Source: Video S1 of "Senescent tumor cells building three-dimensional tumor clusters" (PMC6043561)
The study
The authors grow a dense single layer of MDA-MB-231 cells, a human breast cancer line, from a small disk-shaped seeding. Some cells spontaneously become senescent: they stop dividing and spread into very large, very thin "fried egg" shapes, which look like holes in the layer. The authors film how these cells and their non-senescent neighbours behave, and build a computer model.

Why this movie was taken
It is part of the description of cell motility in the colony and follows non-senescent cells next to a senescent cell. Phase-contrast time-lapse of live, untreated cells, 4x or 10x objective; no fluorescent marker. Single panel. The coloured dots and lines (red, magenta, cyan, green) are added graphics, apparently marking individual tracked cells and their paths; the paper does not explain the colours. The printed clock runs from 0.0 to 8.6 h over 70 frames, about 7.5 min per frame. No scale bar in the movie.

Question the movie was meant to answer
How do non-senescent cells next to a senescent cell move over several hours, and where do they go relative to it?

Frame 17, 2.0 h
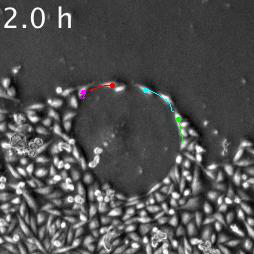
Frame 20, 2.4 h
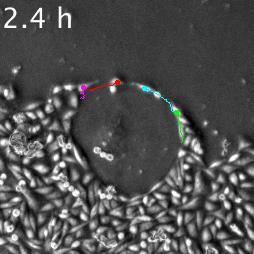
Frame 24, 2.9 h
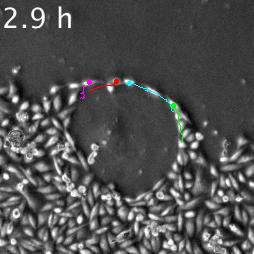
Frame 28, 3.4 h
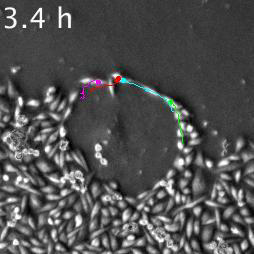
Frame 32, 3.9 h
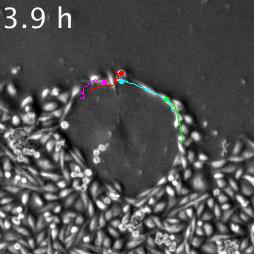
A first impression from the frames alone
Loose round refractile bodies string together, close into a ring and collect at the senescent border. The notes follow single rounded neighbours but not this group. Around 2.1-2.9 h several small round bodies lie in a beaded string running toward the senescent border. By 3.4-4.2 h they form a ring-like rosette with a dark middle. From about 4.4 h a compact cluster sits right at the border, and the edge bulges inward there until about 6.6 h. From 7.1 to 7.6 h a cluster lies farther along the same edge, though its identity across frames is not certain. Dead or mitotic cells jostled at random could do this, but gathering at this border resembles the delivery of detached cells to the senescent cell reported for the companion video. If so, the movie may show the step before loose bodies end up on the lamella. They may equally be debris clumping on the moving layer beneath, with the border only a passive trap.

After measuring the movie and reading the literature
Loose round cells clump beside a senescent cell
One string of loose round cells beside a giant senescent cancer cell gathers into a ring and then a clump at its edge, but none was seen to climb onto that cell and similar clumps lie away from it, so whether it attracts them is not shown.

What could not be settled comes first. Nothing here tells living, dividing and dead cells apart or shows their height, and the comparison of drift with control clumps is inconclusive.

The sequence itself is in the pixels: one case, at one senescent breast cancer cell. Loose bright round bodies already line the border at the start. They make a diagonal chain near 2.2-3 h, collapse into a sheet, open into a ring of roughly eight to ten bodies at about 3.4-4.2 h, and compact at the edge. From frame 52 to 67 the same clump slides along the rim and opens out again. The inward bulge is real, but late on it is built of elongated crawling cells with the clump on or beside them.

The suggested meaning, a step in delivering loose cells to the senescent cell, is not supported. None of the roughly eight to ten bodies was seen to climb onto the thin cell, where about three bodies sit from first frame to last. Three clumps away from the border, one a clear rosette, exist from frame 1; one of the three ends nearer the border. Over all six clumps three end nearer, two farther and one unchanged.

Several measurements lean the other way. The clump nears the border by about 10 pixels by frame 43 and a few more later, when the border also moves. It travels farther than its neighbours in four of four time windows, three of six clumps fail to match the flow around them, and sharp material is densest at the border in frames 35-51. Only 2 percent of matched layer points approached as much, though that test rests on poor outlines. So directed movement remains possible, and passive carriage is an inference, not a result. My first border mask manufactured a cleaner approach and was discarded.

The most likely account is still ordinary: rounded, loosely attached cells stick to each other in a crowded moving layer, and one clump lay at a border.

The paper reports that dividing colonies cluster out of the plane and that rounded daughters reach the senescent core, and admits clusters can form without senescent cells. Figure 2d shows this movie with the bodies unmarked. Video S2 shows bodies reaching the core. The nearest outside paper, PMC8124513, reports round viable cells released around division, and clustering when they cannot attach, in other lines. What is left is one undescribed clump at one border.

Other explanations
1. Directed recruitment to the senescent cell before delivery. For: Video S2 and Figure 4 show rounded daughters reaching the core; A approaches, exceeding its neighbours; border enrichment in frames 35-51. Against: 0 of about 8-10 bodies cross in the 4-5 h at the border; the clump slides along it; only 1 of 3 distant clusters ends nearer. About 0.15.
2. Carriage along the rim by border-hugging cells, which the paper reports. For: after frame 52 elongated border cells lie under or beside the clump and move the same way by eye. Against: measured neighbour flow is about a quarter of the clump's motion in frames 57-70, perhaps under-read. About 0.15 as the main cause.
3. Different bodies at different times: continuous in frames 23-38 and 52-67; some turnover. About 0.05 as a full account.
4. Dead debris versus living or mitotic cells: cannot be told apart without markers; cuts across the others.

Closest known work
PMC6043561 (source, opened): same cells; rounded cells loosen and aggregate at the senescent core, and colonies cluster on jamming; here the aggregate lies at the border.
PMC8124513 (opened at matched passages): SW620, C33a and HeLa release viable round cells mostly during or shortly after division, and they cluster in low-attachment dishes; no senescent cell, no MDA-MB-231. Nearest outside paper.
Left as new: one undescribed clump that stayed at one senescent border.
Abstracts only: PMC5431940, MDA-MB-231 release viable floating cells under metformin plus 2-DG; PMC9632905, senescent tumour cells engulf neighbours, not seen here; PMC5505699, mitotic de-adhesion permits entosis.

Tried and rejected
First border mask with a large filled rectangle: its neat fall from 20 to 3.6 px was partly made by the rectangle (constant fixed-point distances); rejected. Corrected null (n = 250, 2 percent as extreme) is reported but weak, because outlines fail at frames 19 and 47. A simple area mask lost the cell in many frames. Phase correlation inside the layer was unusable. The sharpness threshold does not separate refractile bodies from bright adherent cells. Bodies were not tracked one by one; cluster centres are by eye, about 3 px error (estimate). My earlier wording that the clump stalls after one approach and that the layer explains its motion was too strong and is withdrawn.

